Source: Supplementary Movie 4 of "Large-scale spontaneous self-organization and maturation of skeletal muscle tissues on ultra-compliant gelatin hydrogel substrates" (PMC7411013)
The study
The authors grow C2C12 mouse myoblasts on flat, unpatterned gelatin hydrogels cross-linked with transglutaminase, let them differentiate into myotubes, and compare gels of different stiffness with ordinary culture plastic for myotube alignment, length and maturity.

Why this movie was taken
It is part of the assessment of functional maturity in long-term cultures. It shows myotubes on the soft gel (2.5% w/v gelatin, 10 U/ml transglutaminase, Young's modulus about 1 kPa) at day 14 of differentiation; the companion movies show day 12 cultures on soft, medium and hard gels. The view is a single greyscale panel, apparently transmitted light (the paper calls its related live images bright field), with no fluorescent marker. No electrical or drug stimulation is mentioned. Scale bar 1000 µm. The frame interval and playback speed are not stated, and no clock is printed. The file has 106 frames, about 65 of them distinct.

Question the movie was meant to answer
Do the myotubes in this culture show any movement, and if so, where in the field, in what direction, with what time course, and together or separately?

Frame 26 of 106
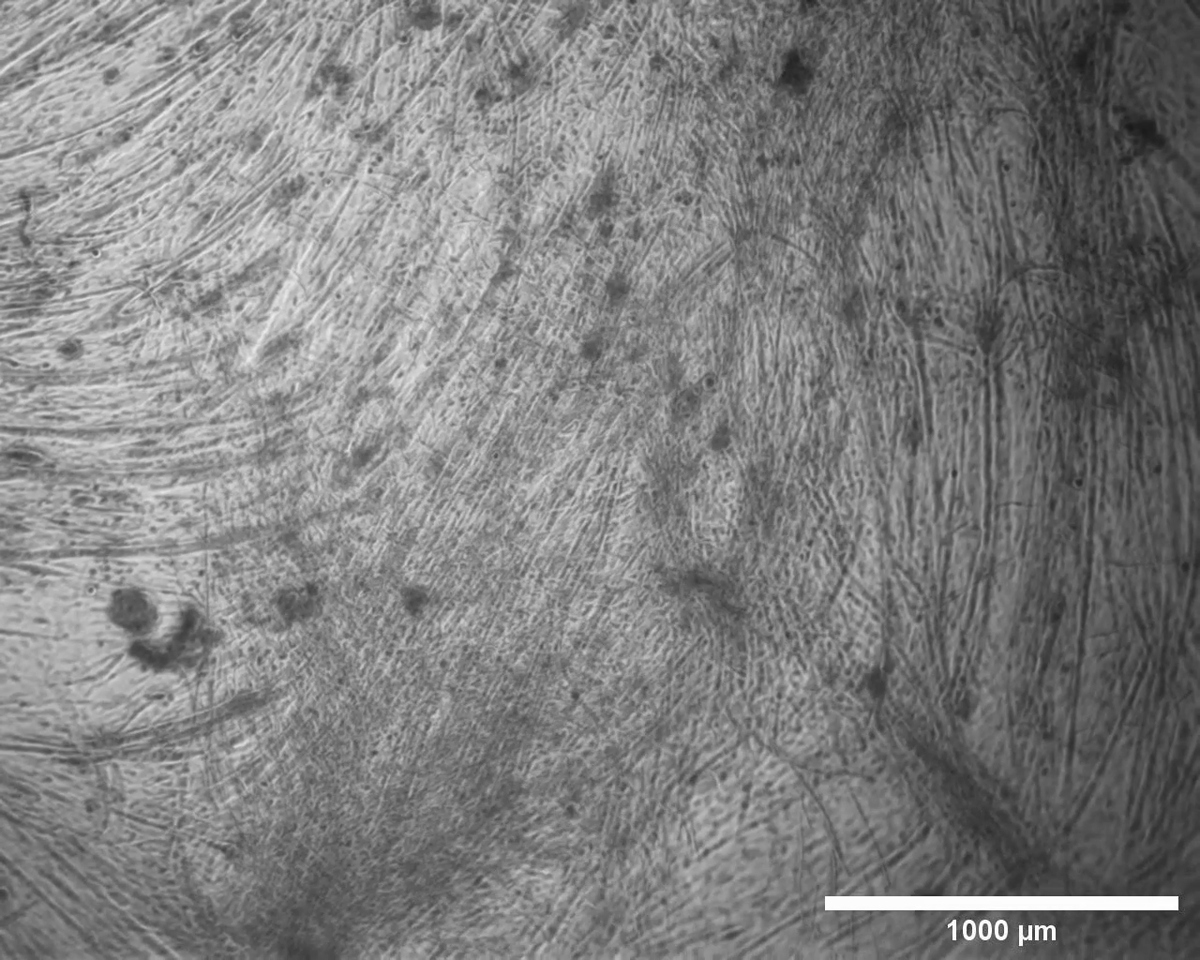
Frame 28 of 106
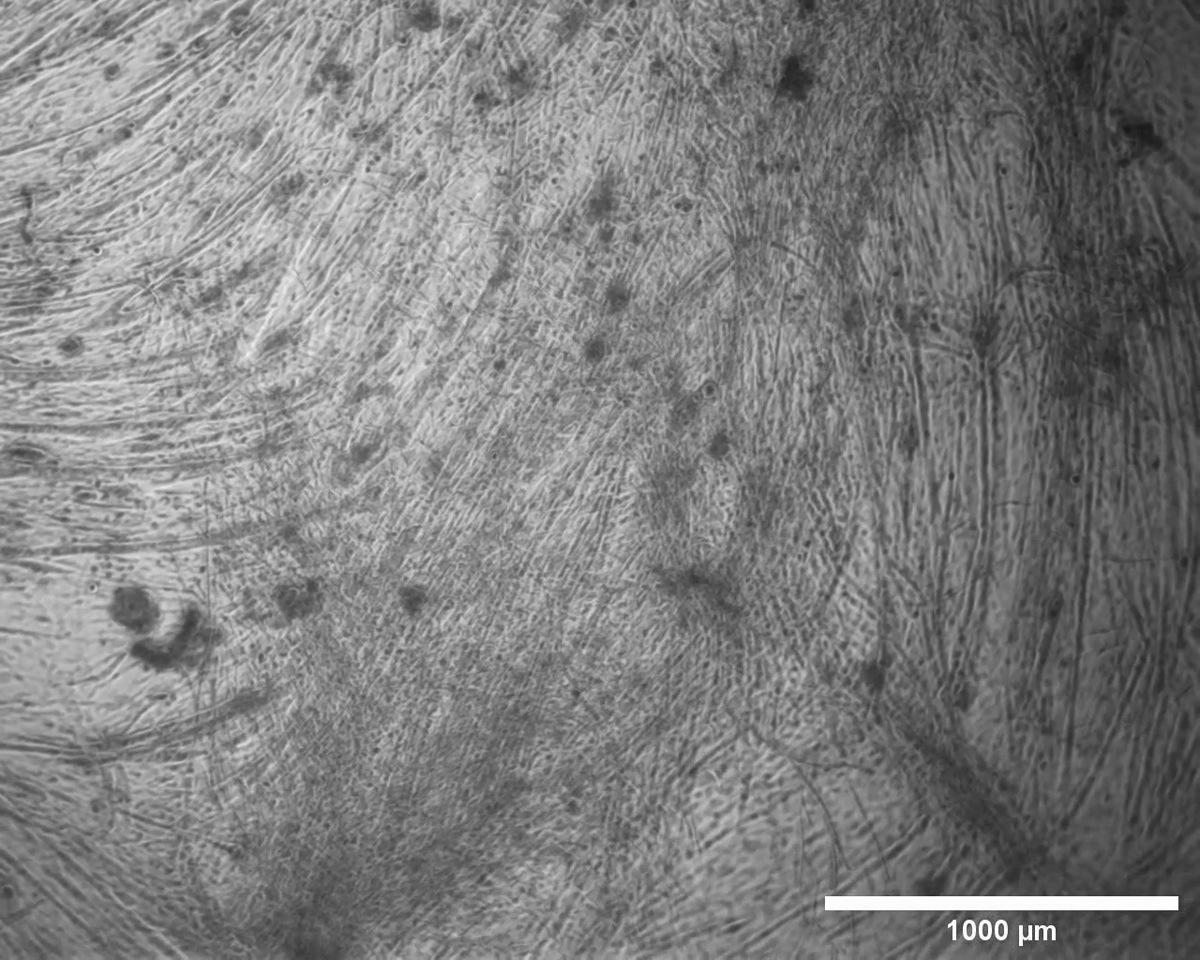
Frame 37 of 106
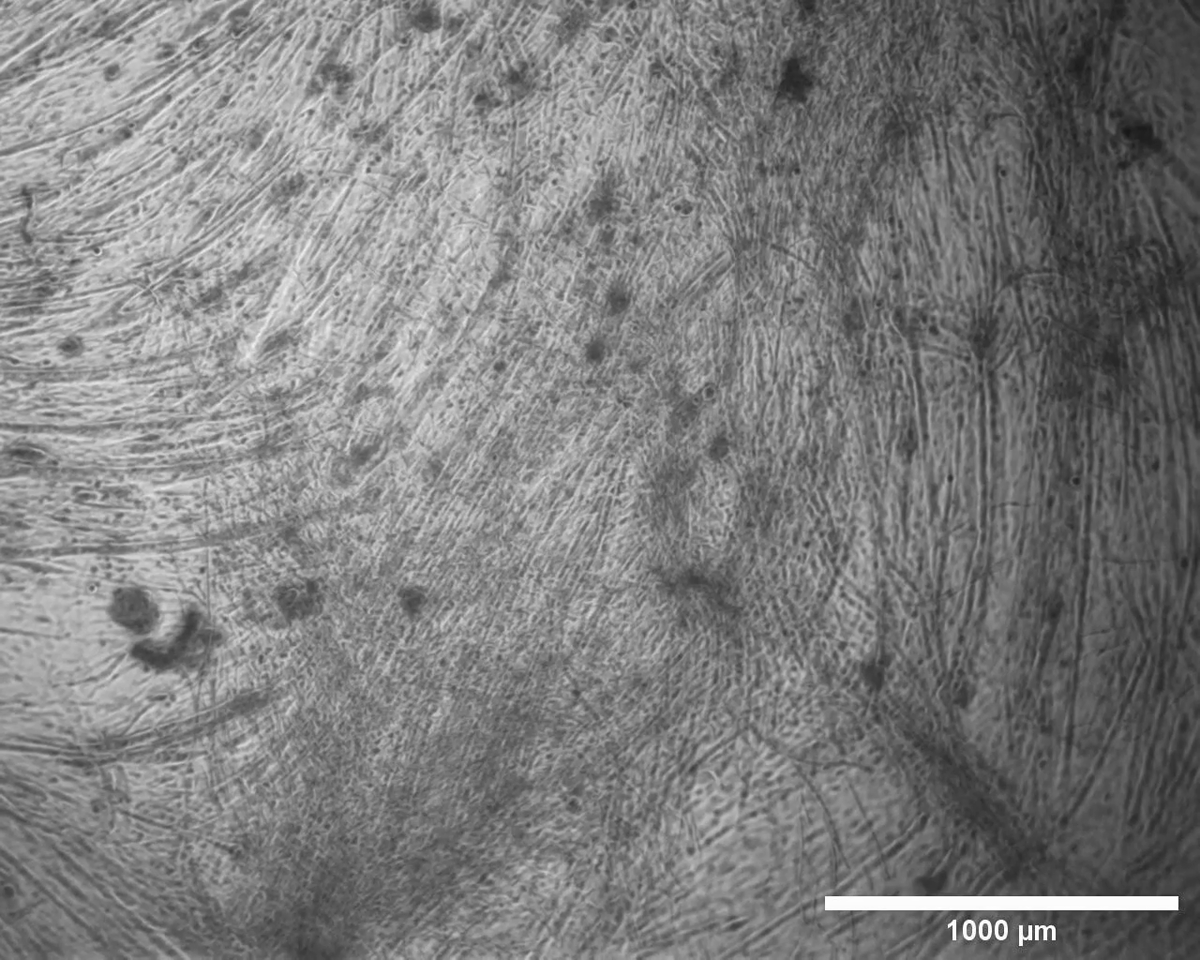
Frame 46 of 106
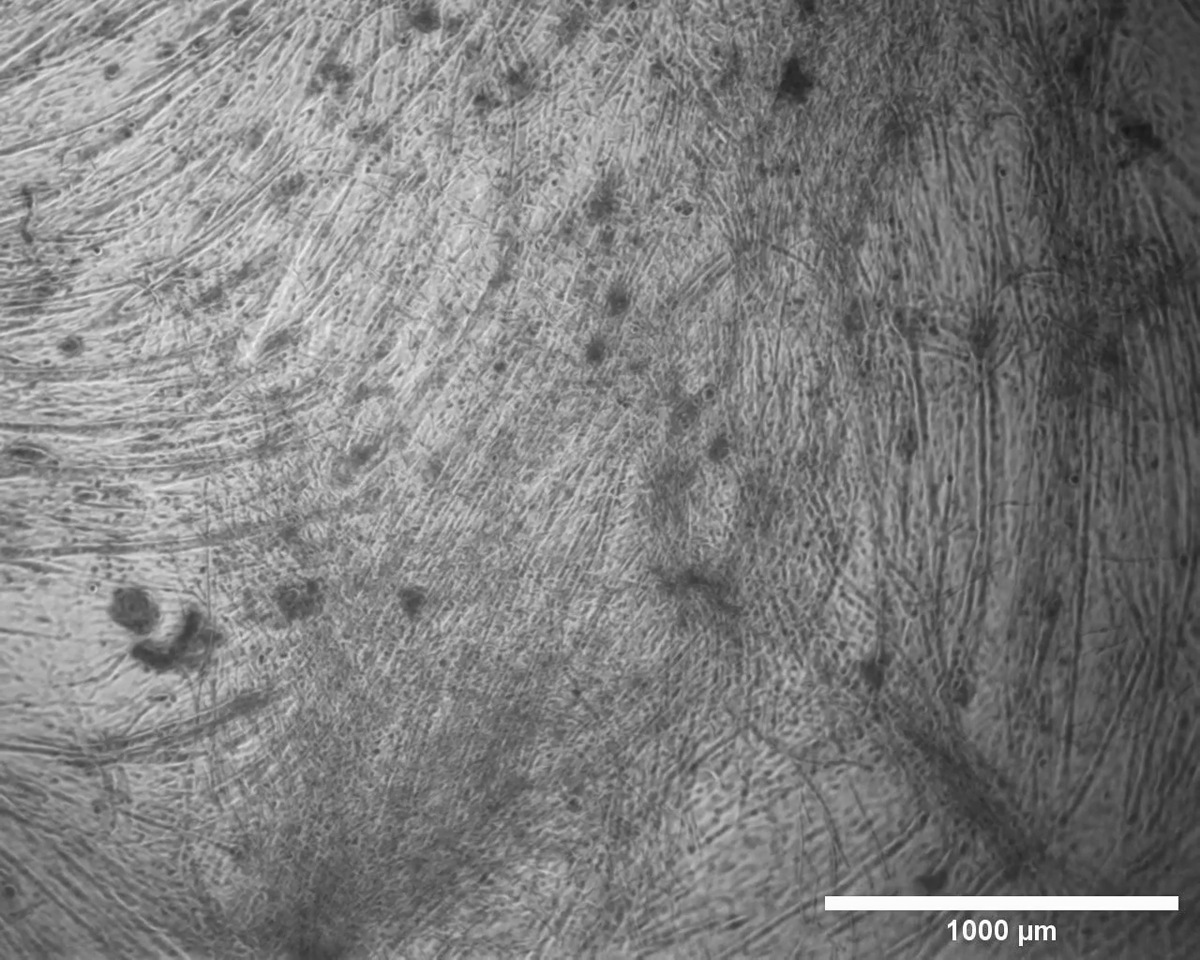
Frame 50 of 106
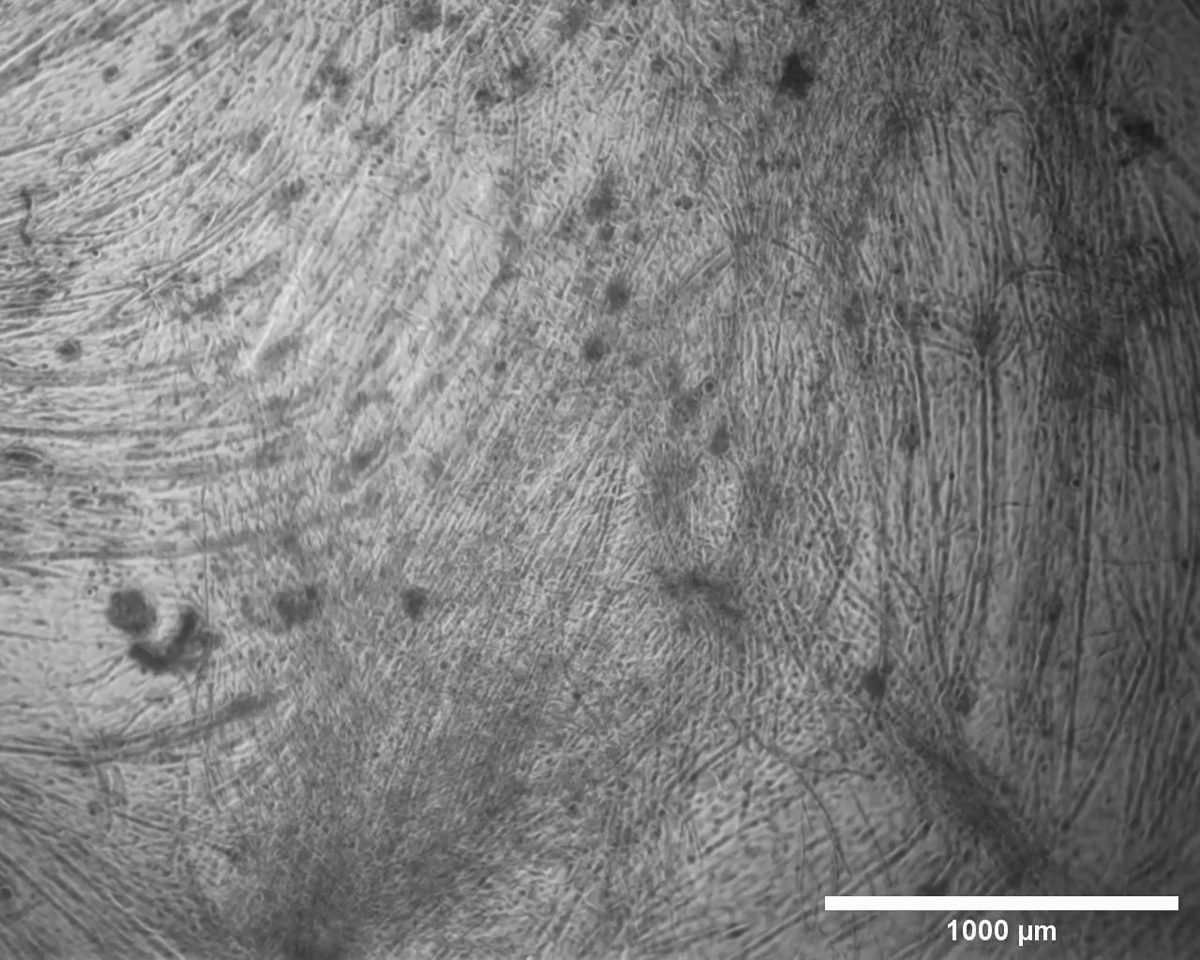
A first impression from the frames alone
Unstimulated tissue switches from brief twitches to one long, rippling hold, then back to twitches. Seen: four brief pulls are followed by a fifth that deepens, holds until about frame 48, releases partly, tightens again and lets go at frames 59-60. The knot, clumps and arc fluctuate by about 5-15 µm during the hold. A brief twitch follows at frame 65. Established: closely spaced activations can add into an unfused tetanus. Inference: the same tissue has at least two activity modes, isolated firing and bursting. A purely constant calcium leak would not readily give the ripple. The legend already names tetanus contractions, so the new part is the unforced switch both ways within one field and the structure of the hold.

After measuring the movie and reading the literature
Unstimulated muscle sheet briefly locks into a tetanus-like hold
Once in one movie, a sheet of lab-grown mouse muscle with no stimulation described stopped twitching, stayed contracted about twice as strongly for about 34 video frames with one partial let-go, then relaxed about as fast as after a twitch and went back to twitching.

What cannot be tested comes first: there is no calcium, voltage, clock or drug, and only one hold, so its cause and how often it happens are open.

What is seen is clear. A nerve-free sheet of mouse myotubes on a very soft gel gives four complete brief twitches (frames 7, 10, 14, 21), rests at 24, then contracts from 25 to a plateau, is strongest at 48, lets go part way by 52, tightens again to 58 and is nearly relaxed by 60. Seven more twitch-like events follow to the end of the file. The hold pulls in the same directions as the twitches, towards the knot region, at nearly twice the size, and exceeds the mean twitch in 195 of 196 places. No frames are repeated or spliced. The ripple is well above resting jitter, although a few hold frames may average motion.

The reader's inference, an unfused tetanus, is partly supported. The sheet contracts abruptly, partly releases and recovers, and at the end relaxes about as fast as after a twitch, which suits activation renewed until about frame 58. But the visible ripple is not a record of the firings. Two twitches three frames apart relax to 26% in between, while the hold dips only to 82-92%. A twitch train at that spacing would be far weaker and far more rippled than the hold, the three-frame rhythm is not statistically secure, and close twitch pairs in the same-gel movie do not add. Faster firing blurred by the frame rate, or a sustained calcium component with modulation, both remain. The reader's point that ripple speaks against sustained calcium is weak.

Nor is the sheet one unit. Ripple is shared left and right (r = 0.93), but the right side is ahead in six of eleven twitch-like events, and at frame 51 45 of 55 left places are at or past rest while all 96 right places are still pulled in.

None of three companion movies shows a hold. The source legend already names this movie 'spontaneous tetanus contractions'; the text says contractions were not stringently analysed, and Figure 4b shows two day-12 frames only. Synchronous spontaneous bursts are known in rat myotubes without nerves. In ten searches I found no displacement record of this two-way switch. It is one measured case of a known kind, of modest interest.

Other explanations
1. Sustained calcium elevation, prolonged depolarisation or contracture with modulation, about 20%. For: shallow ripple, no significant period, no adding of close pairs in movie 1. Against: twitch-like onset, mid-hold release and re-tightening, twitch-like final release. Not excluded.
2. Several units firing out of step and averaging to a smooth hold, about 8% as main cause. For: at frame 51, 45 of 55 left blocks are at or past rest while 96 of 96 right blocks are above 10 µm; the right is ahead in 6 of 11 twitch-like events. Against: left-right ripple r = 0.93 at zero frame lag.
3. Blending, compression, splice, drift or focus, about 2%. Against: distinct frames, rest position recovered to about 0.3 px, spatially varied direction. Motion averaging may alter ripple depth.
4. Unrecorded stimulus or handling: none mentioned; legend says spontaneous. Untestable in pixels.

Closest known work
Nearest: PMC7411013 (source, opened) names a spontaneous tetanus in this very movie; no trace or description of the switch found. Left as new: the measured two-way switch, amplitudes, the mid-hold release and the zone differences, in one event.
Nearest mechanism: PMC5095645 (opened by passages): primary rat myotubes on electrode arrays fire concomitant spontaneous bursts, some near-synchronous. Differs: electrical, rat, no twitch-to-hold displacement trace in the passages read.
PMC4574010 (opened by passages): regular spontaneous contractions of pig myotubes; no tetanus in the passages returned.
PMC12717204 (opened by passages): C2C12 on ultra-compliant gelatin, spontaneous twitching; tetanic stimulation is imposed at 30 Hz.
PMC7712960 (opened by passages): spontaneous human iPSC myotube contraction; no spontaneous hold in the passages returned.
PMC4924097 (opened): no match for 'spontaneous' or 'tetan'.
PMC5021327 (abstract opening only): evoked unfused tetanus in rat motor units decomposed into unequal twitches.

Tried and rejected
- First tracking script failed on a library argument; rewritten.
- 28-px search limit gave a false drop at the bottom-right blob at frames 47-48; rerun at 50 px.
- Reading the roughly 3-frame ripple as a firing rate: rejected.
- Deconvolution residual as evidence for summation: not used, more candidate onsets than frames.
- Strict field-wide simultaneity: rejected after the rise-time check.
- Frame duplication or splicing: none.
- Companion movies as examples of a hold: 0 of 3.

